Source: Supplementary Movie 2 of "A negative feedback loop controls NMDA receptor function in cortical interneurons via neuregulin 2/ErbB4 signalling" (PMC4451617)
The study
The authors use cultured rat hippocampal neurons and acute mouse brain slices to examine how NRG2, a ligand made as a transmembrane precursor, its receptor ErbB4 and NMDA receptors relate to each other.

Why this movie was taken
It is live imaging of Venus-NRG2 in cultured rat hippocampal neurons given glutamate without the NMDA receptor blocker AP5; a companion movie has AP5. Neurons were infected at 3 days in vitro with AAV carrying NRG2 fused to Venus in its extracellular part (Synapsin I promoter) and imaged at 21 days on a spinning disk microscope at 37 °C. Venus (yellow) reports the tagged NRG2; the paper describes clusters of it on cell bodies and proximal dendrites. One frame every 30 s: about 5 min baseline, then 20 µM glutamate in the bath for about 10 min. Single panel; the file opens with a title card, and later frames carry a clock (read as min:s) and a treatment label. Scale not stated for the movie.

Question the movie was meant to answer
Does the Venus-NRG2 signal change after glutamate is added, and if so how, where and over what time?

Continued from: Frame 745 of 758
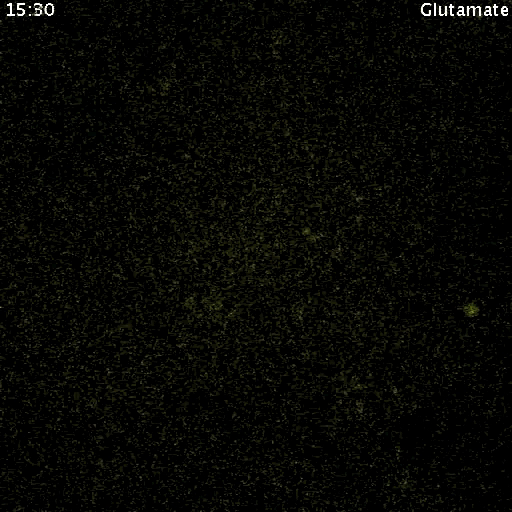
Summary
Neurons make NRG2 as a membrane-spanning precursor whose extracellular part can activate ErbB4. This neuron held tagged precursor in roughly thirty to forty separate patches, probably on its soma and nearby dendrites, although no cell outline is visible. From 0:00 to 5:00 the patches kept their positions and most of their brightness, which suggests a lasting anchor; in other work proNRG2 binds the ER protein VAP where ER meets plasma membrane [PMC9917868]. At 5:30, the first glutamate-labelled image, some patches dimmed while others brightened. A neuron with AP5 showed a similar mixture and then recovered, so this step is mostly a disturbance from adding solution. Real loss followed: about half the patch signal remained at 6:00, just under 40% at 6:30 and about a fifth at 7:30. Patches emptied in place, without migrating or merging. Meanwhile the weak signal between them rose by about half, then returned close to its resting level by 10:00. This suggests that NRG2 first spread from its clusters and that its tagged part then left the cell, probably by shedding. The clusters stayed depleted through 15:30. Calcium and cleavage were not imaged.

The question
Yes: the neuron loses its clustered Venus-NRG2 after glutamate. The loss involves patches across the soma group and most outlying ones, is clear by 6:00, mostly complete by 7:30 and not reversed by 15:30. Frames 121 to 313 show the stable baseline, 341 the disturbance at addition, 381 to 421 the loss and 521 to 745 the sustained depletion. With AP5, a companion neuron keeps about 95% of its patch brightness over the same time, so NMDA receptors are probably needed and bleaching is not the cause, although each condition shows one cell. How is answered partly: the brief rise between patches favours dispersal followed by removal, and other work finds NMDA receptor-driven release from VAP and cleavage by ADAM10 [PMC9917868]. This movie cannot prove cleavage or exclude uptake into acidic endosomes.

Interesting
1. Patches emptied at different rates. The farthest elongated patch kept its peak brightness at 6:30, when most soma patches had lost over half their signal, and had mostly faded by 7:30. A broad round outlier barely dimmed at all and may be debris. Local calcium entry, protease access or anchoring may differ along dendrites; depth could also explain it. Confidence is low to moderate. Volumetric imaging of NRG2 with a calcium reporter would test it.

2. The signal between patches rose while patches emptied and fell afterwards. Confidence that it changed is moderate to good; that it is dispersed surface NRG2 is moderate, since defocus or released protein could add to it. A cleavage-resistant NRG2 should keep the haze if shedding removes it, and imaging with a VAP or Kv2.1 marker would show whether the underlying domain comes apart first.

3. Faint spots that persist to the end mostly do not mark former clusters. They lay at dim sites before glutamate, became clearer around its addition and then did not fade. They may be internal precursor, autofluorescence or protected sites. Surface antibody labelling, an additional cytoplasmic tag and an uninfected neuron would distinguish these, and glutamate washout would show whether the clusters rebuild.

